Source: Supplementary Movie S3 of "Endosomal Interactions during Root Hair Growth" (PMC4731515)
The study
The authors film early and late endosomes carrying fluorescent protein markers in living Arabidopsis thaliana root hairs, from bulge to mature stage, using spinning disc microscopy, and measure their position, size and motion with particle tracking.

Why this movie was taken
It is a close look at the motion of individual late endosomes in a root hair of a seedling expressing GFP-2xFYVE, with no drug treatment mentioned. The marker binds the lipid PI3P, mainly on late endosome membranes, and appears as white spots on black. Right: overview of the root hair, with a small boxed region. Left: enlargement of that box. Thin lines in the enlargement appear to be tracking overlays added by the authors, not cell structures. The matching figure is described as a single optical slice. The exact growth stage of this hair is not stated in the caption; the related measurements used growing root hairs. The printed clock runs from 0.0 to 84.0 s over 256 frames (about 0.33 s per frame). No scale bar is visible in the frames seen.

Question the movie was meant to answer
How do individual late endosomes in the boxed region move over time, and how do their paths and spacing relate to one another?

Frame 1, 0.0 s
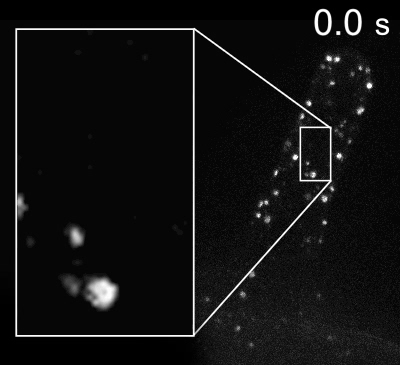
This root hair is a single epidermal cell that extends at its tip, where secretion adds membrane and wall material and endocytosis retrieves some of the membrane. Retrieved cargo passes through early endosomes to late endosomes (multivesicular bodies), which sort proteins for delivery to the vacuole. Late endosome membranes are rich in the lipid PI3P, so GFP-2xFYVE marks them as discrete spots. In root hairs generally, myosin XI motors pull organelles along actin filaments, and the resulting cytoplasmic streaming carries others along. The movie asks whether neighbouring endosomes share paths, keep their distance or move independently.

At the start, the hair holds dozens of separate late endosomes, from the dome down the shank. Many sit along the flanks, with fewer in the middle, probably because a vacuole confines the cytoplasm to a peripheral layer, although a single optical slice misses endosomes above and below it. In the boxed part of the shank, one bright endosome lies beside a dimmer one, with a smaller one slightly tipward and another cut by the box edge. The bright body's uneven outline could mean a large multivesicular body or several clustered endosomes. The dim neighbour may carry less PI3P or lie out of focus. Motion cannot yet be judged.

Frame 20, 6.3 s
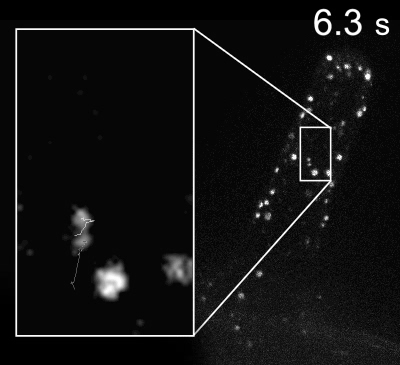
The late endosomes in this part of the shank move independently, and each one changes pace. The dim endosome leaves its bright neighbour after about 1 s and runs almost straight tipward until about 3 s. It then slows and wavers, and by 6.3 s it almost touches the smaller endosome ahead, near where that one started. The leading endosome also shifts tipward, then sideways and partly back, so the follower closes the gap. The bright body only creeps tipward. Another endosome has been moving tipward along the nearest flank from the start and crosses the baseward corner of the box from about 4.6 s, so the longest transport here happens beside nearly static neighbours.

A straight run followed by jitter fits a myosin pulling along actin and then detaching or pausing. Streaming alone would probably carry such close neighbours more equally, though local flow could contribute. The follower's route suggests a shared actin track, but actin is not labelled. The two endosomes remain distinguishable, so this is close contact at most, not fusion. The dim endosome's departure shows that it was separate from the bright body.

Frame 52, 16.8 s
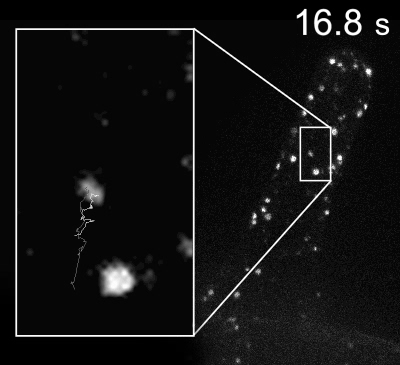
Two of the late endosomes stop behaving independently and move as a pair, so the earlier picture of independent motion now needs qualifying. The follower stays close behind the leader, and from about 11.5 s their GFP-2xFYVE signals blend into one elongated patch. It creeps tipward with sideways jitter, much more slowly than the follower's earlier run. The patch turns from lengthwise to nearly crosswise by 15.2 s, and by 16.8 s the tracks suggest the follower has drawn level or slightly ahead.

The entwined tracks would fit tethering or a shared actin strand or bundle. Confinement in the same thin cytoplasmic strand could also hold them together. Blending does not prove fusion, because the endosomes may simply be closer than the microscope can resolve.

The bright body barely moves, while the endosome from the flank leaves the box and apparently continues tipward along that side. Uniform streaming would not produce such different speeds, so local tracks, flow or anchoring probably matter.

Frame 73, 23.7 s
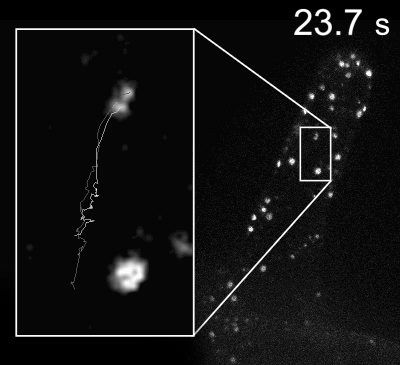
The paired late endosomes now switch from creeping to a fast run, and they make it together. Until about 20.4 s they barely advance, although at 17.8 and 19.1 s they separate into two distinct GFP-2xFYVE spots, the tracks placing the former follower in front. By 21.4 s they have closed into one compact patch. They then shoot tipward over about a second, and by 23.7 s they have slowed, their nearly superimposed tracks bending the same way. Two spots are again visible at the end, which argues against fusion.

Starting together and following the same curve strengthens the case for a shared actin bundle or a physical link, perhaps with motors on one endosome pulling both. A local stream in a thin cytoplasmic strand could also do this, since it would carry close neighbours alike. Streaming across the whole region is unlikely, because the bright body only drifts slightly tipward and sideways meanwhile. The tracks keep the former follower in front throughout the run, so the pair holds its order while it moves fast.

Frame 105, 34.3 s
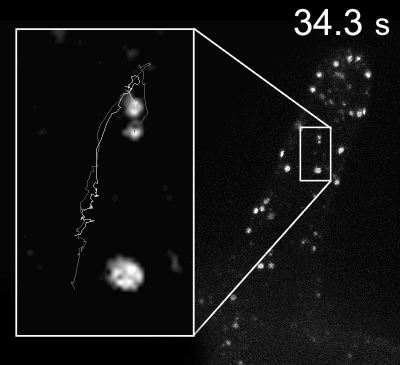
The paired late endosomes reverse direction, so their association survives both a stall and a return toward the hair base. They advance more slowly until about 27 s, with the front endosome pulling slightly ahead, then waver and loop near the same place. By 30.6 s the front one has begun falling back. Over the next 2 s it runs baseward past its partner and becomes the leader, while the other moves back a shorter distance. Both have slowed by 34.3 s and remain two distinct GFP-2xFYVE spots, again arguing against fusion.

The front endosome's return path lies beside its outward path, which would fit a switch to a neighbouring actin filament of opposite polarity, since plant myosin XI motors generally move one way along actin. A local return stream could do the same. Their unequal steps and changing order argue against a rigid link; a flexible tether or shared cytoplasmic strand remains possible. The bright body stays nearly in place, so any stream must be local.

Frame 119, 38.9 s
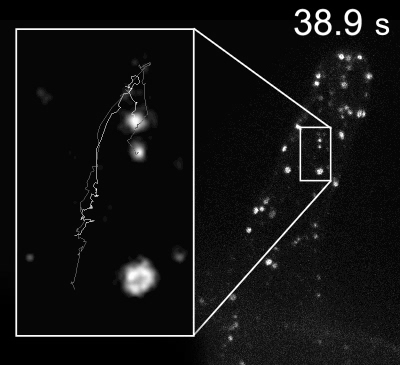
The paired late endosomes settle into a slow, shared retreat toward the hair base, much slower than the front endosome's earlier dash. Their gap widens slightly until about 37 s, then stays nearly constant as both almost stall by 38.9 s. A loose link that reaches its limit could produce this, but so could slow drift in the same cytoplasmic strand. The small sideways kink in the front endosome's track suggests weak or intermittent pulling rather than a sustained motor run.

Meanwhile, a late endosome on the nearby flank moves tipward, faster after about 36.6 s, and one on the opposite flank advances a little. Tipward transport along the flanks with baseward return in the middle resembles the reverse-fountain streaming known from growing root hairs. Only a few endosomes show it here, and oppositely oriented actin tracks could do the same. The bright body drifts mainly sideways, so the region still does not move as one. Its dimmer centre at the end could reflect PI3P on a large outer membrane or a ring of clustered endosomes.

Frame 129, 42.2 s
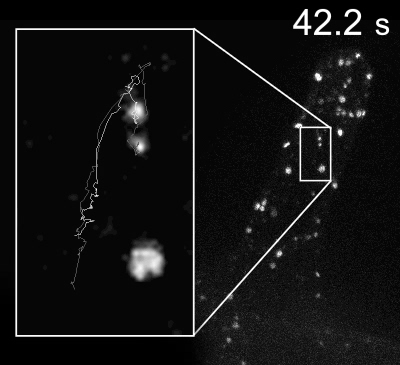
The paired late endosomes stop retreating and creep back tipward, again together. They barely move until about 40.5 s, then both shift slightly, keeping nearly the same spacing. This is far slower than their earlier runs and fits a stall with weak pulling or drift in shared cytoplasm, not sustained motor transport. The bright body also moves tipward from about 40.5 s, somewhat farther than the pair, so a weak local flow, or movement of a common actin strand, may now be carrying all three.

Association is not unique to this pair, nor always lasting. Farther down the shank, three endosomes along one flank draw into a tighter group, while nearby a bright endosome slides tipward past its dimmer neighbour and leaves it behind. Proximity alone therefore does not make endosomes travel together.

The dim centre noted in the bright body is not stable. Its GFP-2xFYVE pattern changes from ring-like to patchy between moments, so it is weak evidence for a single large membrane; shifting clustered endosomes or noise remain possible.

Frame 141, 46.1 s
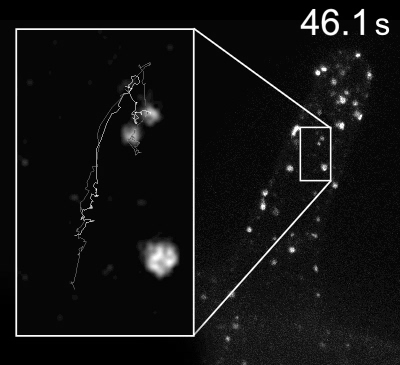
The paired late endosomes stay together but swing around each other, so a weak flow carrying them and the bright body alike, as suggested earlier, no longer fits well. The trailing endosome creeps tipward and to one side, while the front one jitters until about 44.8 s, then shifts to the other side. Their gap narrows slightly and their alignment becomes oblique. A flexible tether would allow this, as would a twisting actin bundle or shear within shared cytoplasm. The bright body drifts sideways from about 43.5 s, in the front endosome's direction but starting earlier.

Along the opposite flank, across the hair from the bright body, late endosomes exchange partners. The group of three compacts, then from about 44.8 s one separates and moves tipward, leaving the rest as a single GFP-2xFYVE patch, probably two unresolved endosomes. Farther tipward, another endosome catches one ahead, and their signals blend by 46.1 s. These meetings and partings suggest transient crowding on shared tracks, making the central pair's long association more notable.

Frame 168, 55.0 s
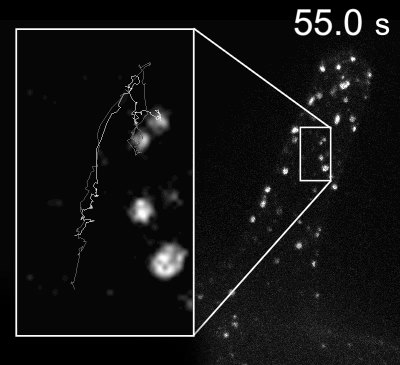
The paired late endosomes close up and then part again to about their starting gap without separating for good. The trailing one moves tipward until their GFP-2xFYVE signals nearly touch by 50.7 s, while the front one shifts sideways. The trailing one stays close until 53.4 s, then falls back baseward. A stretchable tether or a shared cytoplasmic pocket would fit this limited range, whereas a rigid link would not.

Another bright endosome enters beside the pair from the nearest flank at about 49 s. It moves inward and baseward, quickly at first, and almost stops by 53.4 s just tipward of the large bright body. It may have switched from a motor run to a stall, or left a narrow stream. Neither the pair nor the bright body follows, so any flow is very local.

On the opposite flank, the endosome cluster beside the box splits: from about 48 s one member draws out tipward, is distinct by about 49 s, and then jumps ahead after about 51 s, leaving two behind. That again suggests temporary crowding rather than fusion.

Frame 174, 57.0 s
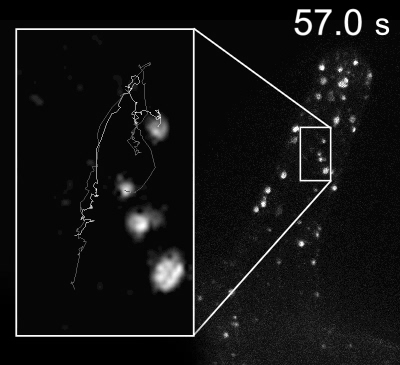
The paired late endosomes part company, which weakens the idea that a short tether holds them together. The trailing endosome shoots baseward and slightly toward the nearest flank, fastest until about 55.7 s, then slows as its path curves inward and becomes almost sideways by 57.0 s. Its partner moves only a little baseward, so their gap more than doubles. The smooth curve suggests a myosin-driven run along a bent actin bundle or a change between bundles, although a narrow local stream could also carry it.

The bright endosome that arrived earlier and the large body also drift baseward, much more slowly, so weak shared flow may add to the motion. A dim endosome draws up beside the former until their GFP-2xFYVE signals blend, a new close contact but not proof of fusion.

On the opposite flank, one endosome advances tipward to join two others while another, farther tipward, slips baseward. Such opposed movements fit separate tracks better than a single stream along that flank.

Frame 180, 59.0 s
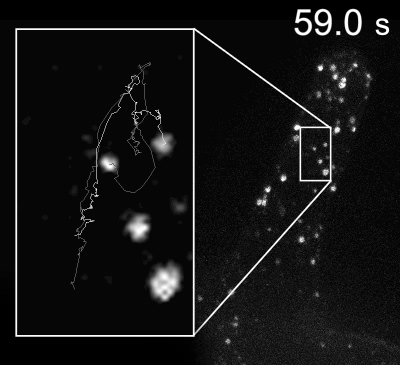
The late endosome that broke away now completes a U-turn: it curves back tipward and inward, away from the nearest flank, while its former partner creeps baseward. Moving in opposite directions, they end almost side by side, their gap slightly narrower but still wide. Both nearly stall from about 58.3 s. The turning endosome moves far more slowly than in its baseward dash and approaches the lane the pair used for its fast tipward run. It may have transferred to actin of opposite polarity, or be following a curved bundle. A small local eddy could produce the same opposed motions, whereas a single stream could not; renewed pulling through a long tether is possible but unsupported.

The dim endosome leaves the bright one it had joined, drifting tipward toward the nearest flank, so their blended GFP-2xFYVE signals reflected temporary contact. The bright one barely moves, while the large body keeps drifting baseward. On the opposite flank, a trailing endosome draws level with another, a further close meeting without evidence of fusion.

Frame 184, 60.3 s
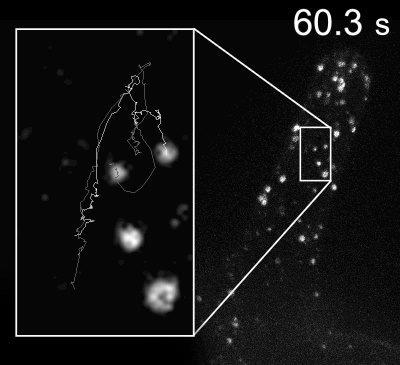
The late endosomes in this stretch of shank now all drift toward the hair base, the clearest sign so far of a shared slow flow or a moving actin bundle. The former partner, the later arrival and the large body shift steadily, while the turning endosome stalls until about 59.6 s and then joins them, partly retracing its tipward path. All four cover broadly similar distances, but their staggered starts and different sideways shifts argue against one rigid support. The U-turn therefore does not lead into the old fast lane, which weakens the idea of a motor transfer there.

The former pair stays widely separated, so moving in the same direction need not mean a renewed link. The turning endosome's GFP-2xFYVE signal only flickers, with no lasting loss, so it keeps its PI3P and stays in the optical slice as it moves. An endosome on the flank just baseward barely moves, and on the opposite flank one shifts tipward past its neighbour, so any flow is local.

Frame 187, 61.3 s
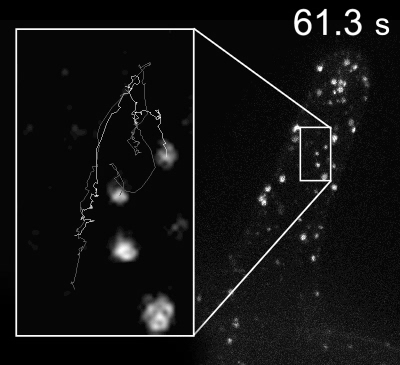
The baseward drift speeds up, but the late endosomes share it unequally, so a uniform local flow fits less well. After about 60.6 s the turning endosome, the later arrival and the large body all move faster toward the hair base. The former partner shifts only slightly before almost stopping, although an endosome on the flank just tipward of it also moves baseward. This patchwork fits a narrow stream or sliding actin bundle with the partner at its edge or anchored, though separate myosin pulls could also explain it.

The turning endosome crosses the bottom of its earlier U-turn and continues baseward. Its gap to the former partner widens while it gains on the later arrival, further weakening the tether idea. Endosomes on the opposite flank stay put, and two deeper in the shank edge tipward.

The large body's GFP-2xFYVE pattern again shifts from ring-like to filled to patchy, so its internal structure remains unresolved.

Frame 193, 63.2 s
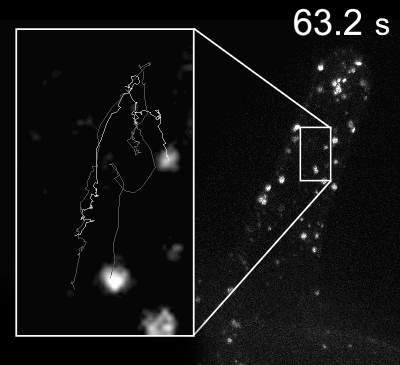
The turning late endosome switches from slow drift to a directed run and catches the later arrival. It heads almost straight toward the hair base, accelerating until about 62.9 s, while the later arrival keeps a slow, steady pace in nearly the same line. Their GFP-2xFYVE signals touch at 62.9 s and form one bright patch by 63.2 s. Overlap of two endosomes would explain the brightness; fusion remains unproven.

The follower's acceleration is better explained by myosin pulling along actin than by the shared drift alone, although a faster, very narrow stream remains possible. Their alignment suggests a common bundle or cytoplasmic strand, with the slower endosome perhaps weakly driven or held back. The former partner barely moves, so the follower's run ends their association for now.

The large body shifts baseward early, then nearly stalls. On the nearest flank an endosome edges tipward, as does another deeper in the shank, so any baseward flow stays local.

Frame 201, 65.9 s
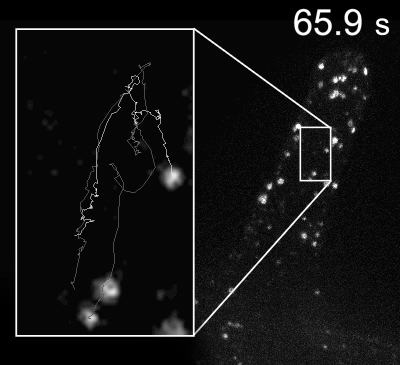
The running late endosome overtakes the later arrival instead of fusing with it, so overlap does explain the brief bright patch. By 64.2 s the patch is two-lobed, and the smaller GFP-2xFYVE spot then emerges baseward. It bends away from the nearest flank, runs on until about 64.6 s, slows and almost stalls by 65.9 s. The tracks assign this spot to the runner, although identities could have been exchanged during overlap.

The larger late arrival keeps drifting slowly baseward. Passing it so closely fits myosin pulling the runner around it on another strand of the bundle better than one stream carrying both.

The former partner resumes baseward drift, mostly after 64.6 s, as the runner slows. That delay and their wider gap argue against a short tether. The large body edges baseward and toward the nearest flank, partly leaving the box.

In the dome, a cluster separates into two groups from about 64.6 s, while another endosome slides baseward along the periphery, so local sorting of neighbours also happens near the tip.

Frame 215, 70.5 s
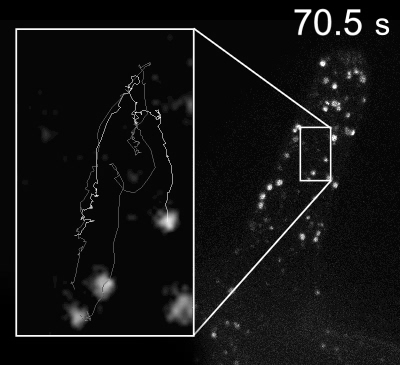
The late endosomes in this stretch of shank no longer share a baseward drift: one continues, two stall and one reverses. The former partner keeps moving baseward at a fairly steady pace, curving slightly away from the nearest flank, and slows only after about 69.8 s. Meanwhile the runner jitters in place until about 68.8 s, then creeps sideways toward the hair's middle. Their gap narrows because the partner advances, which is no evidence of a renewed link. The late arrival stalls too, perhaps held back or without an engaged motor.

The large body moves tipward and closer to the flank. Its motion opposes the partner's, so separate actin tracks or a sharp shear between streams fits best. Tipward flow near the flank suits reverse-fountain streaming, but the stalled inner endosomes do not.

On the opposite flank, one bright GFP-2xFYVE patch resolves into two spots, another temporary crowding. In the dome, a central group shifts baseward as neighbouring endosomes disperse.

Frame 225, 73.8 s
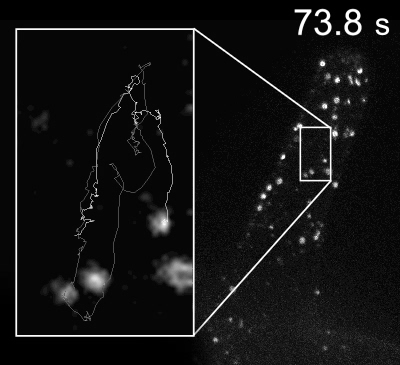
The late endosomes in this stretch of shank now mostly move tipward or stall, ending the baseward drift. The runner keeps creeping sideways until about 71.5 s, then speeds up tipward and toward the hair's middle before slowing. It leaves its outward path and ends close to where the original follower's track began. The tracks make it that same endosome, so it has completed an approximate round trip. Its delayed speed-up and separate return route fit capture by another actin strand, though a local return stream could also carry it.

The late arrival only creeps tipward and inward, so the runner draws nearer, but their GFP-2xFYVE spots remain distinct. The former partner almost stalls with a slight inward drift, showing no sign of being pulled by the runner.

The large body continues tipward, then spreads inward, still patchy and sometimes ring-like, consistent with a rearranging cluster or a deformable membrane. Another endosome on the nearest flank also edges tipward, but one just baseward stays put, as does a row of four on the opposite flank, so neither flank streams uniformly.

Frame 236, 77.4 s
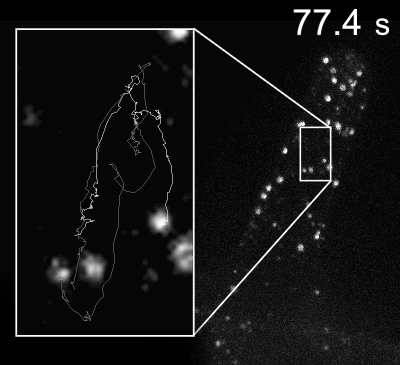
The late endosomes at the baseward end of this stretch take a short tipward step together, then stall. The runner and the late arrival both advance mainly between 75.1 and 75.8 s, the runner slightly farther, while the former partner stays put. Their shared timing suggests a brief local stream or a shift of common actin more than two separate motor runs, although linked or coincident pulls remain possible. The runner finishes its loop beside, rather than on, the original follower's starting track.

The large body moves more steadily tipward and back against the nearest flank. Meanwhile another bright endosome slips baseward into the box from its tipward corner, turns by about 76 s and partly withdraws, while a neighbour outside the box moves tipward. Such opposed moves so close together fit separate actin tracks better than one stream.

The late arrival's GFP-2xFYVE signal also turns briefly ring-like, then patchy. Because smaller endosomes flicker this way too, noise is now a likelier cause of the large body's changing pattern than real membrane rearrangement.

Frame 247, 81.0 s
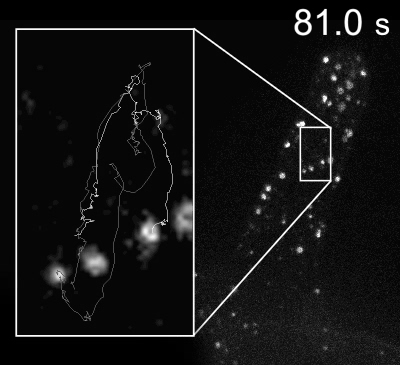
The late endosomes along the flanks keep moving tipward while those farther in mostly stall, so flank transport is now the steadier part of the system. The large body advances tipward at a nearly constant pace and draws level with the former partner, which shifts the other way: a small inward step at about 78.5 s, a pause, then another step inward and slightly baseward after 80.4 s. Opposed motion at such short range again fits separate actin tracks or sharp local shear. The runner only slips baseward and back, and the late arrival creeps tipward, so their earlier joint step does not continue.

The bright endosome at the box's tipward corner re-enters until about 79 s, then leaves, apparently tipward toward the dome, though loss from focus is possible. On the opposite flank, the front member of the row of four and one farther tipward advance while three stay put. Tipward flank motion suits reverse-fountain streaming, but those stationary neighbours suggest anchoring or selective motor engagement.

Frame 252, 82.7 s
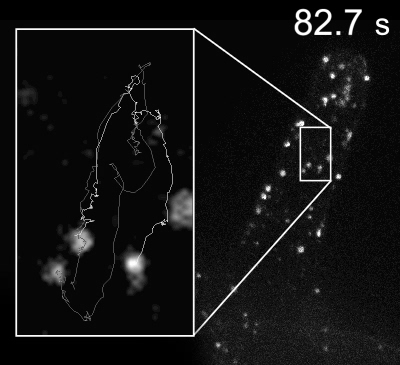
Transport resumes among the inner late endosomes, in opposite directions. The former partner breaks from its stall and moves baseward and toward the hair's middle, fastest between 81.4 and 81.7 s, then more slowly. The late arrival moves tipward and inward, skirting the runner, which stays put. By 82.7 s the late arrival lies over the route of the original follower's first tipward run, and it moves at nearly the follower's pace then, as if another endosome had used the same long-lived actin bundle, though it could simply be crossing it.

The large body still creeps tipward beside the flank, so motion alternates across this short width: tipward, baseward, then tipward. A single reverse-fountain circuit would not give that pattern, whereas separate actin tracks of differing polarity, or a small eddy, could. A dim GFP-2xFYVE tail on the former partner's baseward side persists from 82.0 s and may be a companion endosome.

In the dome, a peripheral endosome slips baseward while inner ones regroup, so local rearrangement continues there too.

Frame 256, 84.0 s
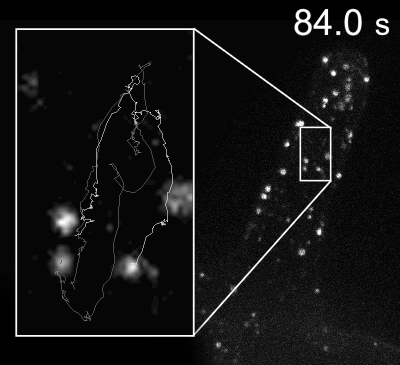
The inner late endosomes end the movie exchanging motion: the former partner nearly stalls after its baseward step, while the late arrival keeps a steady tipward and inward pace. It leaves the original follower's route, so it was probably crossing that path; this weakens the idea that it had reused the same actin bundle. The runner now creeps tipward too, about half as far and slightly toward the nearest flank. Their spacing hardly changes as they line up along the hair, so loose shared flow is possible, though different sideways shifts argue against one rigid support.

The former partner's dim GFP-2xFYVE tail swings toward the nearest flank and becomes a partly separate spot, supporting a companion endosome rather than a tubule. The large body still edges tipward, now slightly inward.

Over the whole movie, paths are shared only temporarily: endosomes pair, reverse and part without demonstrated fusion. Intermittent myosin pulling on differently oriented actin, plus local streaming, probably explains this best, but neither was labelled.

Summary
A root hair is a single tip-growing cell. Its late endosomes, marked by GFP-2xFYVE bound to PI3P, sort endocytosed cargo for the vacuole. In this hair they occupy the dome and shank and alternate stalls, jitter and short directed runs.

One endosome ran tipward from about 1 to 3 s and closed on another. From about 11.5 s the two crept as a pair, ran tipward together between about 21.4 and 23.7 s, then reversed between 30.6 and 34.3 s. They stayed near each other until about 55 s, and parted by 57 s. One, by its track the original follower, made a U-turn, ran baseward and overtook a third endosome (63 to 66 s). It returned tipward after 71.5 s, ending near its own starting point. Its former partner moved baseward later by another route. Meanwhile flank endosomes often moved tipward, though many stayed put.

Such stop-and-go motion fits myosin XI pulling on differently oriented actin, plus local streaming. In other work on root hairs, mitochondria turn around along circular actin bundles, and streaming follows a reverse-fountain pattern (PMC3953408). Neither actin nor myosin was labelled here.

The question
Late endosomes move intermittently, with frequent reversals, and share paths only for a time. The tracked pair shared a nearly superimposed tipward route (21.4 to 23.7 s) with the former follower in front, reversed and switched order with variable spacing (30.6 to 38.9 s), then separated (55 to 59 s) and took different baseward routes (59 to 70.5 s). Other endosomes met, blended and parted without demonstrated fusion.

The movie clearly shows the paths and changing spacing of these two endosomes, with the completed tracks visible at 84.0 s. It answers the wider question only partly: two tracks in one optical slice cannot show how typical this is, identities are uncertain during overlap, and the cause of motion is not visible.

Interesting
1. One endosome completed an approximate loop within the shank in about 75 s. This could mean local recirculation between oppositely oriented actin tracks or in a small eddy. I am fairly sure of the loop, though swapped identities at overlaps are possible, and unsure of its cause. Imaging labelled actin and inert tracer particles together, with and without myosin XI mutations, would test it.

2. Two endosomes stayed associated for about 40 s through a stall, a fast run and a reversal, while nearby encounters were often brief. A flexible tether, shared bundle or confinement could explain this; I am moderately sure it exceeds chance. Pair lifetimes could be compared with simulated independent tracks, and photoconverting one endosome would test content exchange.

3. One body is much larger and brighter than its neighbours and often seems slower, with a shifting ring-like or patchy signal. It could be a cluster or an enlarged multivesicular body; I cannot tell which. Fast super-resolution imaging or correlative electron microscopy would distinguish them.

